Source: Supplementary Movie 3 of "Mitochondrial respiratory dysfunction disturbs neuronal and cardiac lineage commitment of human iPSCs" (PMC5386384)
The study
The authors made iPSC lines from a healthy control and from two patients with the heteroplasmic mutation m.3243A>G. Two lines from patient 1 share the same nuclear genome but carry about 40% or 90% mutant mtDNA; the line from patient 2 carries over 90%. They test how the mutation load affects directed differentiation into cardiomyocytes and neurons.

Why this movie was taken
Movies 1-3 belong to the cardiac part, in which iPSCs went through stepwise induction (Activin A, then BMP4 and bFGF, then DKK-1) and a maturation medium on Geltrex-coated plastic. The file has no label; from the order of the lines this is probably the patient 1 line with about 90% mutant mtDNA, but this is unsure. Single panel, greyscale transmitted-light view of a cell mass in culture; no fluorescent marker is described for the movie. Day of differentiation, frame interval and scale are not stated.

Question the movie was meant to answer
Does any part of the culture move, and if so where, how often and how regularly?

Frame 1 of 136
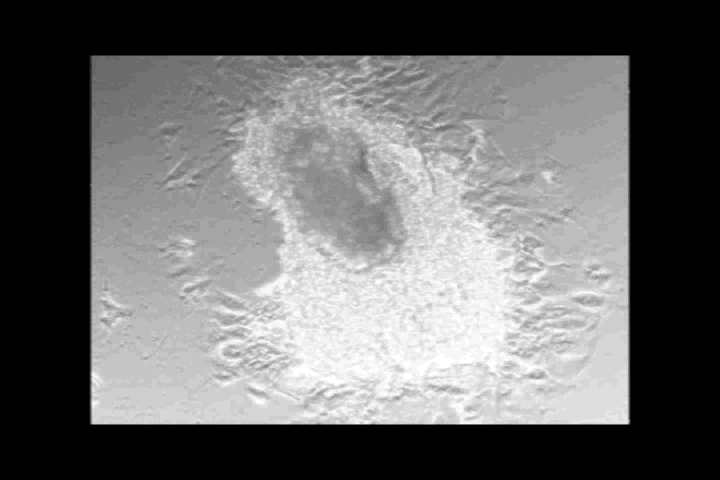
The differentiating iPSCs have organised into a colony of three zones: a thick, optically dense mound, a compact sheet of small, tightly packed cells around and below it, and flattened, elongated cells spreading over the Geltrex at the margin, leaving bare substrate beyond. Activin A, BMP4/bFGF and then DKK-1 push cells through mesoderm toward cardiac fate, the last by blocking Wnt signalling. In other iPSC cultures, cardiomyocytes often gather in such thick clusters, while the outer spindle-shaped cells are commonly stromal or fibroblast-like; without markers, both identities here are guesses.

If the mound holds working cardiomyocytes, pacemaker-like cells should depolarise spontaneously, gap junctions should spread the action potential, and calcium released from the sarcoplasmic reticulum should shorten the sarcomeres together, tugging on passive neighbours. Each cycle costs ATP for myosin and for calcium and sodium pumping. The m.3243A>G mutation lies in the mitochondrial tRNA-Leu(UUR) gene and impairs respiratory-chain protein synthesis, so a high load, probably about 90% here, could limit cardiac differentiation or the beat itself.

One frame cannot show contraction. The mound is attached and coherent, with a sharp fold along one flank and a rounded lower border, places where any shortening should show first.

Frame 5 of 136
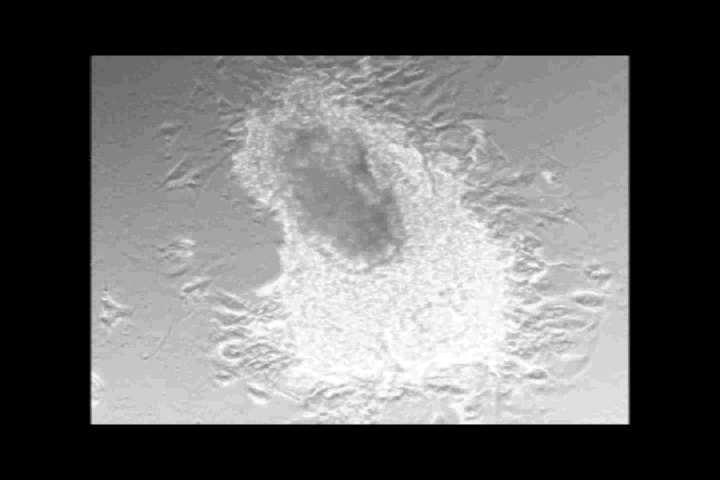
The colony is probably just starting to contract, although nothing is obvious to the eye yet. By the end of the interval the compact sheet has lost about half a percent of its area, and the colony edge beside the bare substrate, the mound and the sheet's far flank have each begun to creep inward. These shifts are only a few times the flicker. The inward arrangement is what makes them believable, because drift would carry everything the same way. The spindle-shaped margin cells hardly move.

If the sheet contains coupled cardiomyocytes, this would be the first rise of calcium and the first cross-bridges pulling against slack and elastic attachments, so force would be building faster than the tissue shortens. One faint step cannot separate that from a slow passive creep. If it is a beat, the same inward movement should grow quickly and then reverse. The effect of mutation load remains open.

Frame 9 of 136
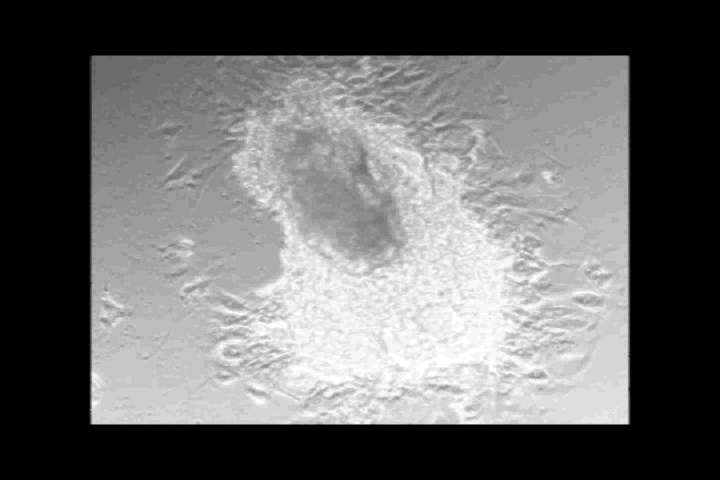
The colony is contracting. The mound, its cleft and its lower rim slide together toward the compact sheet, and the concave colony edge beside the bare substrate moves farther still. The sheet's opposite flank and lower border move inward to meet them, and the nearest spindle-shaped cells are drawn slightly the same way. Isolated cells out on the substrate stay fixed, so this is not drift.

The sheet has lost about 2-3% of its visible area, while the upper edge of the mound has stretched. The shortening cells therefore probably lie mostly in the sheet, and the mound is being pulled. Coupled cardiomyocytes would do this when an action potential crosses gap junctions, calcium rises and sarcomeres shorten almost together, with the thick mound and the margin as the load. No marker identifies the cells. Reversal along the same path, then repetition, would separate a beat from a single tightening of the tissue.

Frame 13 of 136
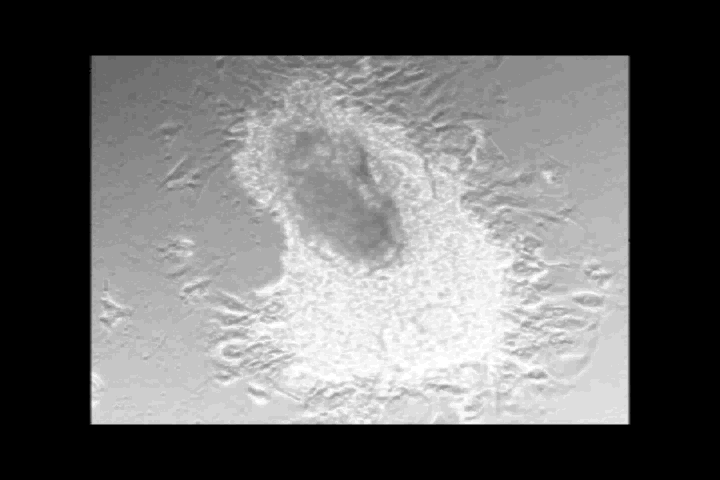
The contraction is still building. The mound moves on in the same direction and has now covered roughly three quarters of this stroke's eventual travel; the cleft, the lower rim and the colony edge beside the bare substrate go with it. The sheet has lost about 4-5% of its area, most of it in its middle and lower parts, and the spindle-shaped cells on both sides are pulled inward by a fraction of the mound's displacement.

The fold in the neighbouring sheet is carried along and loses its crispness while the margin stays equally sharp, so the tissue around it is being deformed, not simply blurred. The upper mound stretches further, which again points to a sheet that shortens and a mound that is pulled. If these are coupled cardiomyocytes, calcium is still high and cross-bridges are shortening the sarcomeres against the elastic stretch of their neighbours. Such work needs ATP at this moment, whatever the mutation load.

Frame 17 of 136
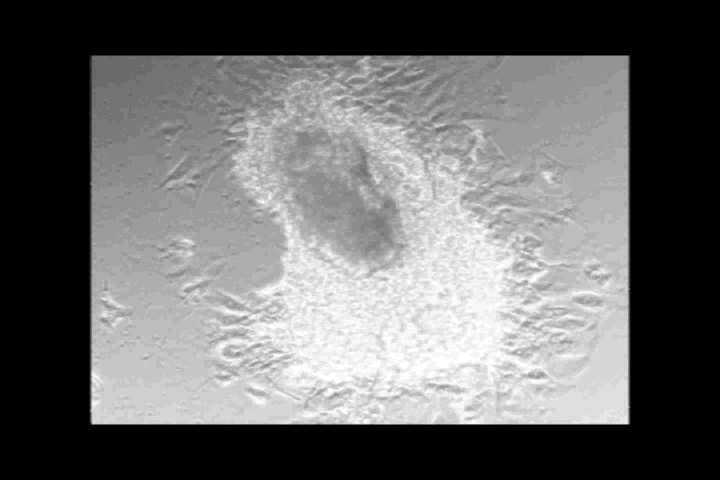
The contraction reaches its peak. The mound's lower end and cleft have travelled toward the compact sheet by about 3% of the mound's length, and the concave colony edge beside the bare substrate by more than 4%. From all sides the movement converges on the sheet below the mound, which has lost about 6% of its visible area.

The mound does not shrink: it gains a little area, and its upper edge is stretched by about 4%. The tissue bridging the mound and the colony edge is stretched even more. This is the pattern expected if contractile cells in the sheet pull on a more passive mound, though a mound that contracts more weakly than the sheet would look similar. At the peak, cross-bridge force is balanced by stretched tissue and attachments, and the stretch is ready to restore the resting shape once calcium falls. The spindle-shaped cells at the nearer margin are tugged by only about a fifth as much, so most of the strain is absorbed close to the sheet.

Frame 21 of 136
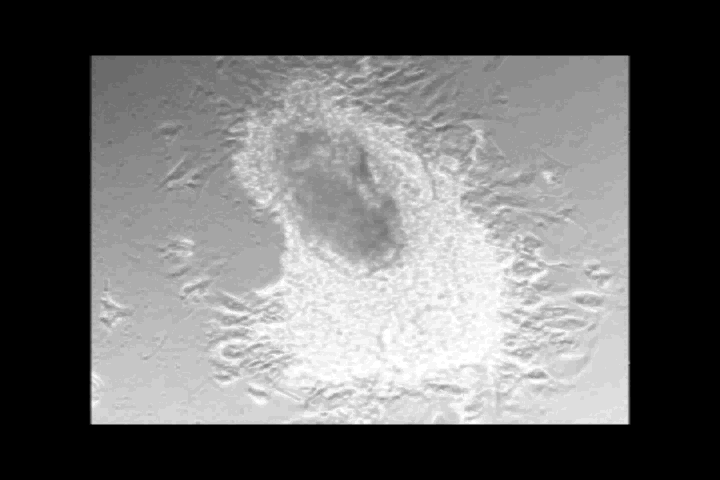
The colony is just past the peak of contraction and begins to relax unevenly. The mound has returned by only about a tenth of its travel, and the colony edge beside the bare substrate is still held close to its farthest position. The strip of sheet next to the mound's lower rim is already regaining area, while the lower sheet stays almost as compact as at the peak and its lowest strip is still shortening.

The margin cells remain tugged toward the colony, so force is still reaching them. In coupled cardiomyocytes this would be the turn from net cross-bridge attachment to detachment, as SERCA returns calcium to the sarcoplasmic reticulum and the sodium-calcium exchanger removes some from the cell. The strip by the mound may simply let go first, or the stretched mound may be pulling it open. Movement alone cannot separate these.

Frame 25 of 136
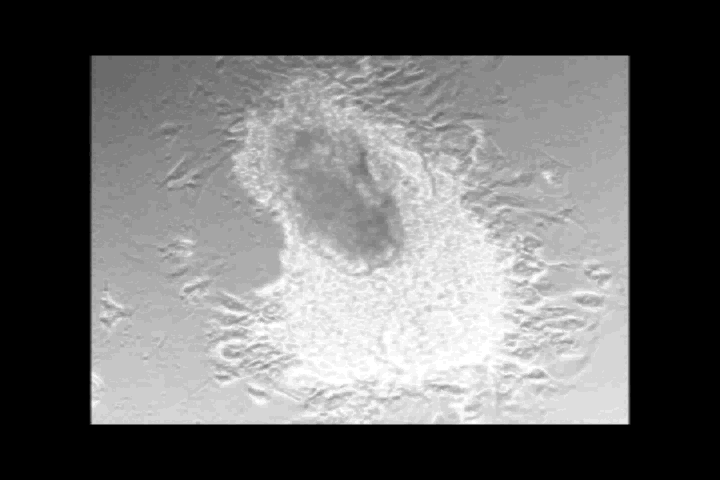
The mound is relaxing. Its lower end, cleft and rim have retraced about half of their travel, so the drawing back here is recoil, not shortening. The colony edge beside the bare substrate follows more slowly.

Relaxation is out of step across the sheet. The strip below the rim has already regained its full area and is slightly stretched, whereas the lower sheet is still compact and its lowest strip is more compressed than at the peak. Sheet cells between the two therefore shift toward the lower border while the mound moves the other way. Calcium probably falls first in cells near the mound, so the cells that are still shortened farther down pull the slack tissue toward them. In another human iPSC-cardiomyocyte sheet, relaxation began at the geometric centre (PMC7511828); here it begins beside the mound. A return along the same path is what cardiac excitation-contraction coupling predicts, and it makes passive settling unlikely.

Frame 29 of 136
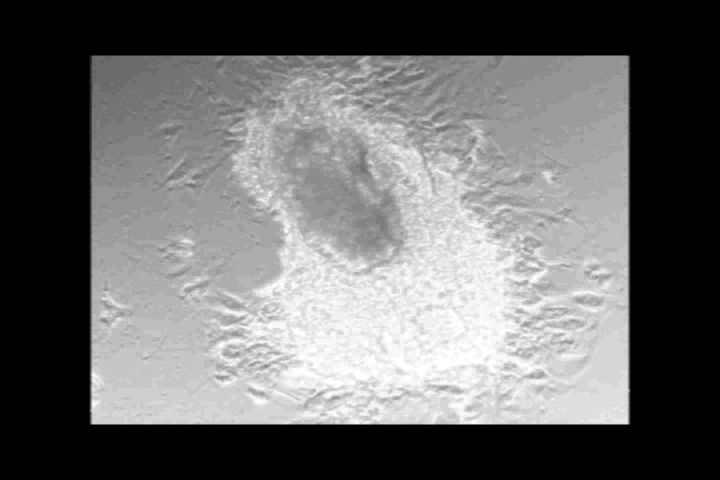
The mound has relaxed most of the way: only about a fifth of the general displacement remains, and the lower rim and cleft are back near their starting positions. The fold in the neighbouring sheet is becoming crisp again as the tissue around it regains its shape.

The last tension sits at the far end of the sheet. Its lowest strip is still compressed by about 5%, and cells in the middle and lower sheet remain shifted toward it, while the upper and middle sheet are back to resting area or a little beyond. On the flank below the concave edge, some spindle-shaped cells have swung slightly past their resting place, away from the sheet. That could be elastic rebound or a pull from cells that are still contracted.

If cardiomyocytes span the sheet, those at the far end are the last to clear calcium or were activated late. The stroke lasts about as long falling as rising, which does not suggest a gross failure of relaxation.

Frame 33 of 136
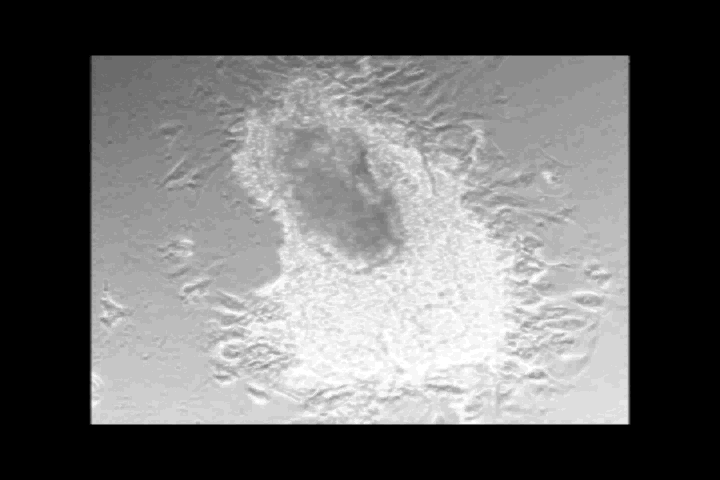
The beat is finishing. The mound, its rim and the cleft lie within a tenth of the stroke of their starting positions, the fold is crisp, and the sheet as a whole has regained its area. Only the lowest strip of the sheet is still slightly compressed, and the last shift of the tissue above it is being lost. The spindle-shaped cells that swung outward are coming back.

The rim and cleft have thus gone out and returned to the same place, so the position reached now is resting length and the shift toward the sheet was the active stroke. From the first movement near frame 5, through the peak near frame 17, the cycle takes a little under thirty frames. A coordinated inward movement with complete recoil fits coupled cardiomyocytes much better than passive settling. One beat still gives no rhythm, and without cardiac markers the cell type remains an inference.

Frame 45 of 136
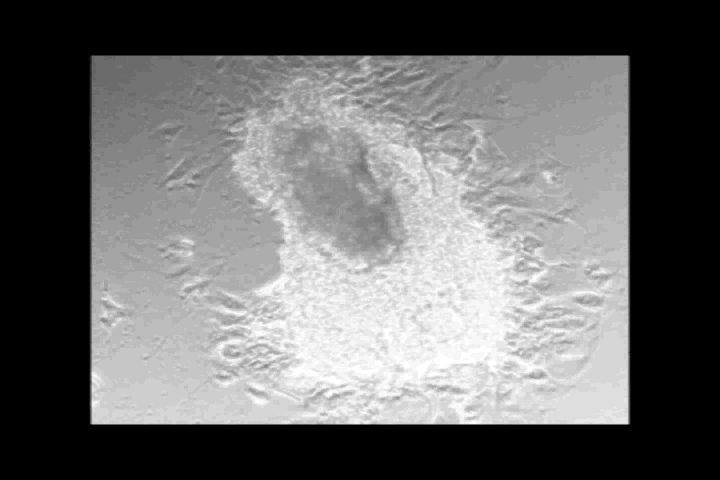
The colony settles to rest after its beat. The mound, the cleft and the sheet creep back over the last few percent of their travel, by amounts too small to see directly, and then hold. The lowest strip of the sheet, the last part still compressed, regains its area early in the interval. Nothing tugs on the margin cells, and no picture in the interval shows a new stroke.

The slow final creep could be the last calcium leaving the cytosol or the viscoelastic recoil of the sheet and its matrix; motion cannot tell these apart. In a spontaneously active cardiomyocyte culture, the quiet period that follows is when pacemaker-like cells depolarise slowly toward threshold, while the sarcoplasmic reticulum holds its calcium for the next release. Stillness after a completed beat is therefore expected and is not itself a sign of energy shortage. Whether another beat follows is needed to judge the rhythm.

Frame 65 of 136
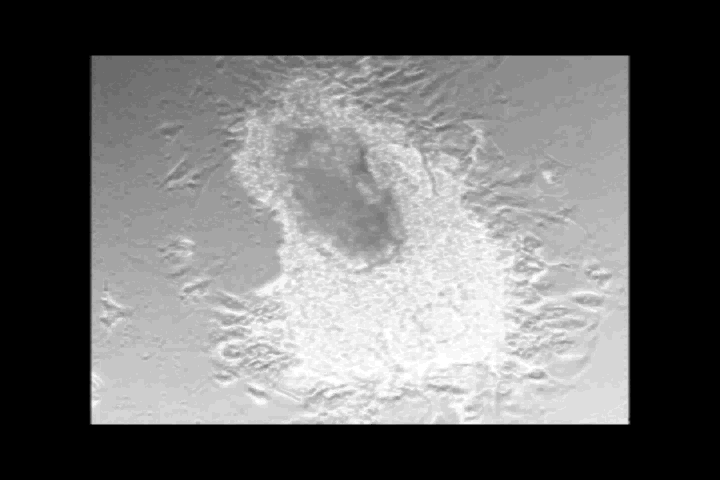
The colony stays at rest throughout this interval. The mound's lower end, rim and cleft, the compact sheet and the spindle-shaped margin cells all hold their positions to a small fraction of the earlier stroke, and none of the pictures shows a weak or partial beat. The fold is equally crisp throughout, as it was before the beat.

This is diastole for the tissue, with cross-bridges detached and passive elasticity setting its shape. The pacemaker site, if there is one, is presumably drifting toward threshold without yet firing, and no other part of the sheet fires on its own. Such quiet is expected of a slowly paced, electrically coupled sheet. The rest already outlasts the beat, but with only one beat seen it could also be the start of a long pause. Neither possibility reports on mitochondrial energy supply.

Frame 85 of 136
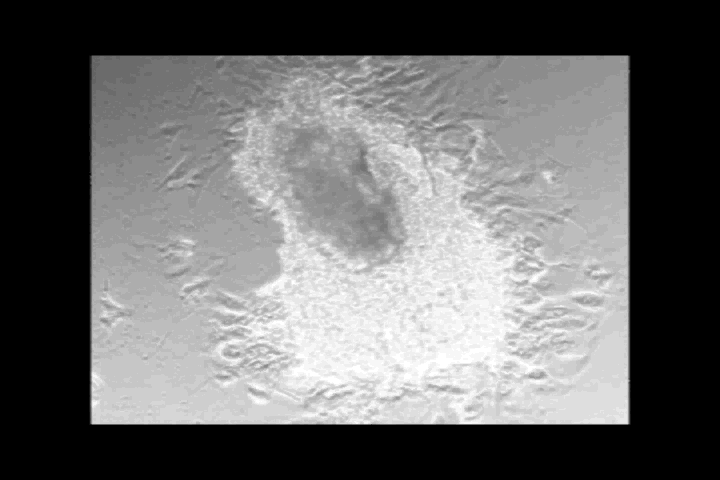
The colony is still at rest. The mound, the sheet, the colony edge beside the bare substrate and the attached elongated cells keep their positions, with no stroke or recoil anywhere in the interval. The resting shape is stable, which shows that the earlier contraction left no lasting displacement and that the tissue is not slowly shrinking or tearing loose.

The quiet phase now lasts at least twice as long as the whole contraction and relaxation. In human iPSC-derived cardiomyocytes a long rest between short twitches is ordinary at slow spontaneous rates, when the pacemaker current brings the membrane to threshold only slowly. Too few pacemaker-like cells, or pumps short of ATP, could lengthen it too. Movement alone does not distinguish these, and the earlier complete beat argues only against a total failure of contraction.

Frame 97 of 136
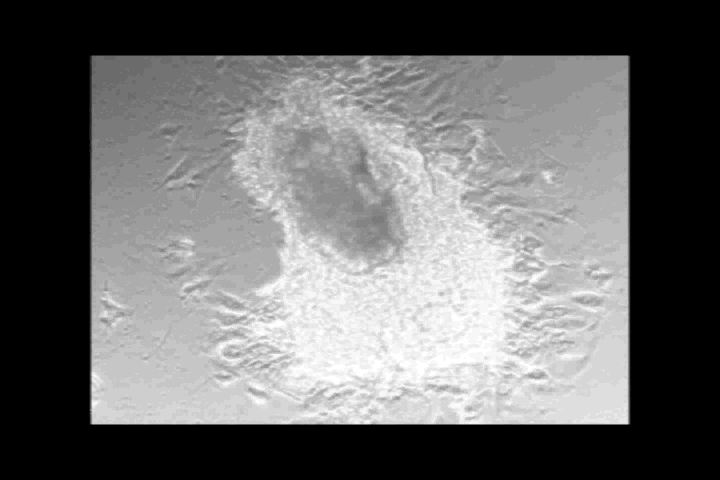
The colony starts a second contraction at the end of this interval, after resting through all the rest of it. In the last picture the mound, its rim and its cleft have moved toward the compact sheet by nearly a fifth of the earlier stroke. The colony edge beside the bare substrate moves the same way, and the sheet's far flank and lower border come inward. The sheet has lost about 1% of its area, and margin cells close to it are beginning to be pulled.

The same tissue moves in the same directions as in the first beat, so the source is a repeatable contractile unit, most simply coupled cardiomyocytes fired again by a pacemaker site. Parts of the sheet start together as far as the picture spacing can show, so no site of origin or direction of spread can be named. The new stroke begins about 90 frames after the first, and everything between was rest.

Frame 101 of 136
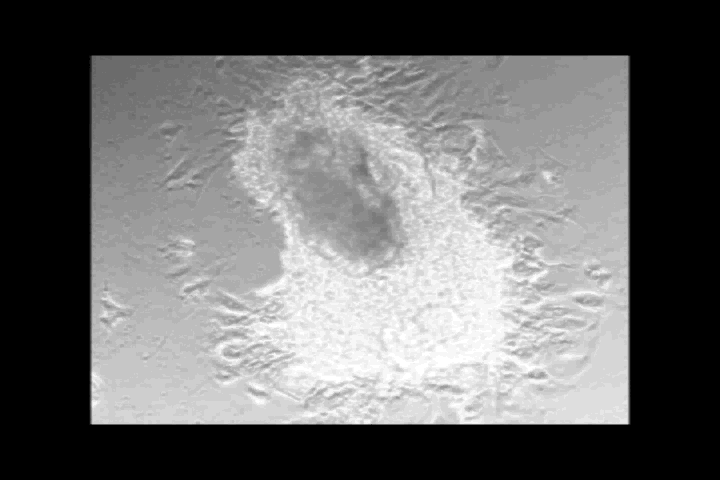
The second contraction is in full progress. The mound, its cleft and the rim have moved well over half the way to the position they reached in the first beat, at a similar pace. The colony edge beside the bare substrate moves farthest, the sheet has lost between 3% and 4% of its area, and the spindle-shaped cells on either side are drawn inward.

The fold in the neighbouring sheet has softened while margin detail stays sharp. The tissue around it is again displaced and deformed, as in the first beat, rather than being relieved of tension by a pushing mound: the motion converges on the sheet, and the upper mound is stretched. If these are cardiomyocytes, excitation-contraction coupling is running the same course a second time, so calcium stores had refilled and ATP was available for another stroke. No relaxation is expected yet at this phase.

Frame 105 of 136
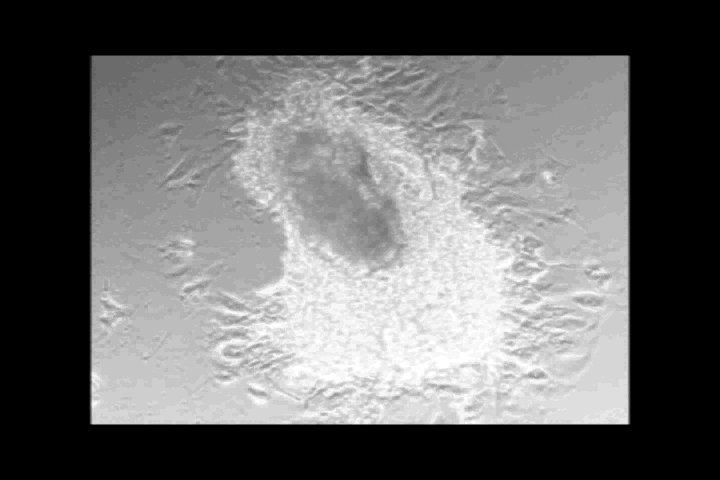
The contraction continues and is now close to its peak. The mound's lower end and cleft have reached about nine tenths of the first beat's travel, and the rim, the outer corner and the colony edge beside the bare substrate have moved with them. The sheet has lost about 5% of its area. Margin cells on both sides are drawn inward, so force reaches them, though it fades within a short distance and isolated cells on the substrate stay put.

The fold remains displaced and soft, and the upper mound is stretched by about 4%. The tissue is therefore still shortening in the sheet against the mound's load, and the absence of recoil means only that calcium has not yet fallen far enough. The stroke slows as it nears its limit, as expected when cross-bridge force approaches balance with the stretched surroundings.

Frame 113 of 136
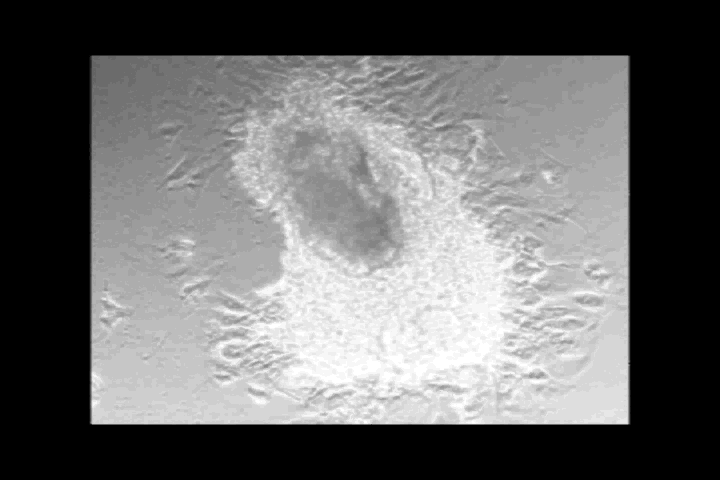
The second contraction peaks and turns into relaxation within this interval. Around the middle of it the mound, its cleft and the colony edge stand as far toward the sheet as in the first beat, and the sheet is again about 6% smaller than at rest. By the last picture the mound has come back by more than a quarter of that travel.

Relaxation starts in the same place as before: the strip of sheet next to the mound's rim has regained most of its area, the lower sheet remains compact, and its lowest strip is still shortening. A repeat of both the amplitude and this order suggests that the delay between upper and lower sheet is built into the tissue, perhaps through later activation, slower calcium removal or a different load at the far end. The matching peak also means that the second beat was not visibly weaker, so one rest period was enough to restore calcium stores and energy for a stroke of the same size.

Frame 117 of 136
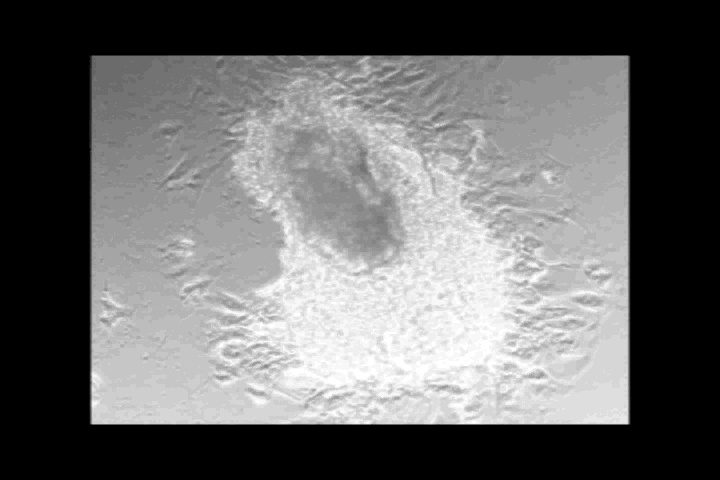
The mound is relaxing quickly. It falls to about a third of its full displacement, with the rim, outer corner and cleft moving back together and the colony edge beside the bare substrate following. The fold in the neighbouring sheet sharpens again as the tissue around it returns.

The sheet lets go in sequence, as in the first beat. The strip below the rim is now slightly larger than at rest, the middle has recovered, and the lowest strip is at its most compressed, about 5%. Cells of the middle and lower sheet are therefore still shifted toward the lower border while the mound retreats from them. The cells there could be contracting late or relaxing late, and slack tissue above is drawn toward them. As calcium is pumped out of the rest, the stretched mound and the margin supply the recoil.

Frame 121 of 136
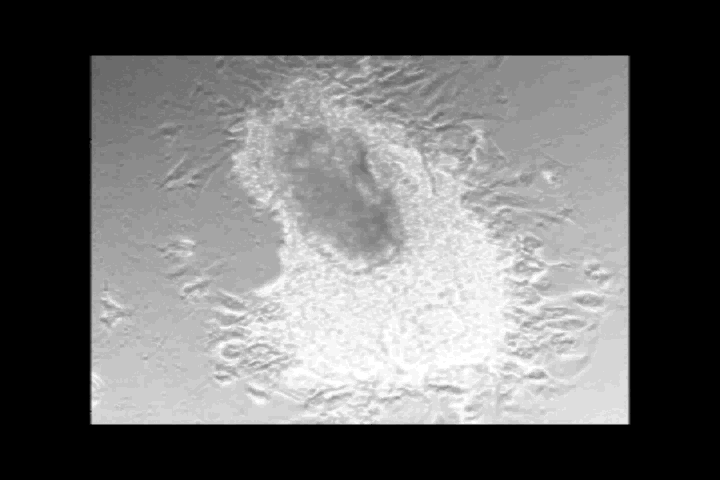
The mound is nearly back at resting length. Its dense lower end, the rim and the crease below it have returned to within about a seventh of the stroke, and the colony edge beside the bare substrate has come back too. What remains is at the far end of the sheet, where the lowest strip is still compressed by about 3% and the tissue above it is slightly displaced.

The spindle-shaped cells on the flank below the concave edge again swing a little past their resting place, away from the sheet, just as they did late in the first beat. A repeated overshoot is better explained by late pull or elastic rebound than by flicker. The recoil of the mound is what relaxing cardiomyocytes should allow once SERCA and the sodium-calcium exchanger have cleared most of the calcium. Both beats have now run the same course.

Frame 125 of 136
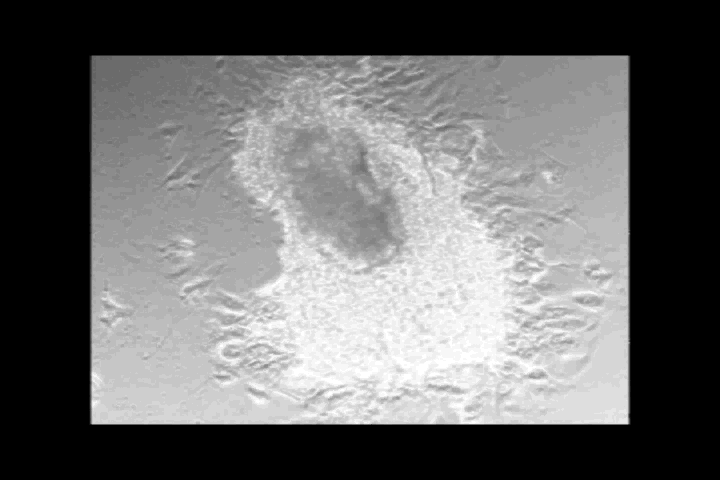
The second beat is ending. The mound and its rim move only slightly, over the last part of their recoil, and the sheet as a whole is back to its resting area. The lowest strip, which relaxes last, loses most of its remaining compression in this interval. The margin cells that had swung outward are returning, and the fold is as crisp as before the beat.

The slight movement here is therefore the tail of relaxation and not an absence of contraction. Nearly all cross-bridges should be detached, with calcium near its resting level. The time from first movement to this point, a little under thirty frames, matches the first beat, so relaxation has not visibly slowed from one beat to the next. That gives no sign of fatigue over two beats, though it cannot reveal a smaller energy deficit.

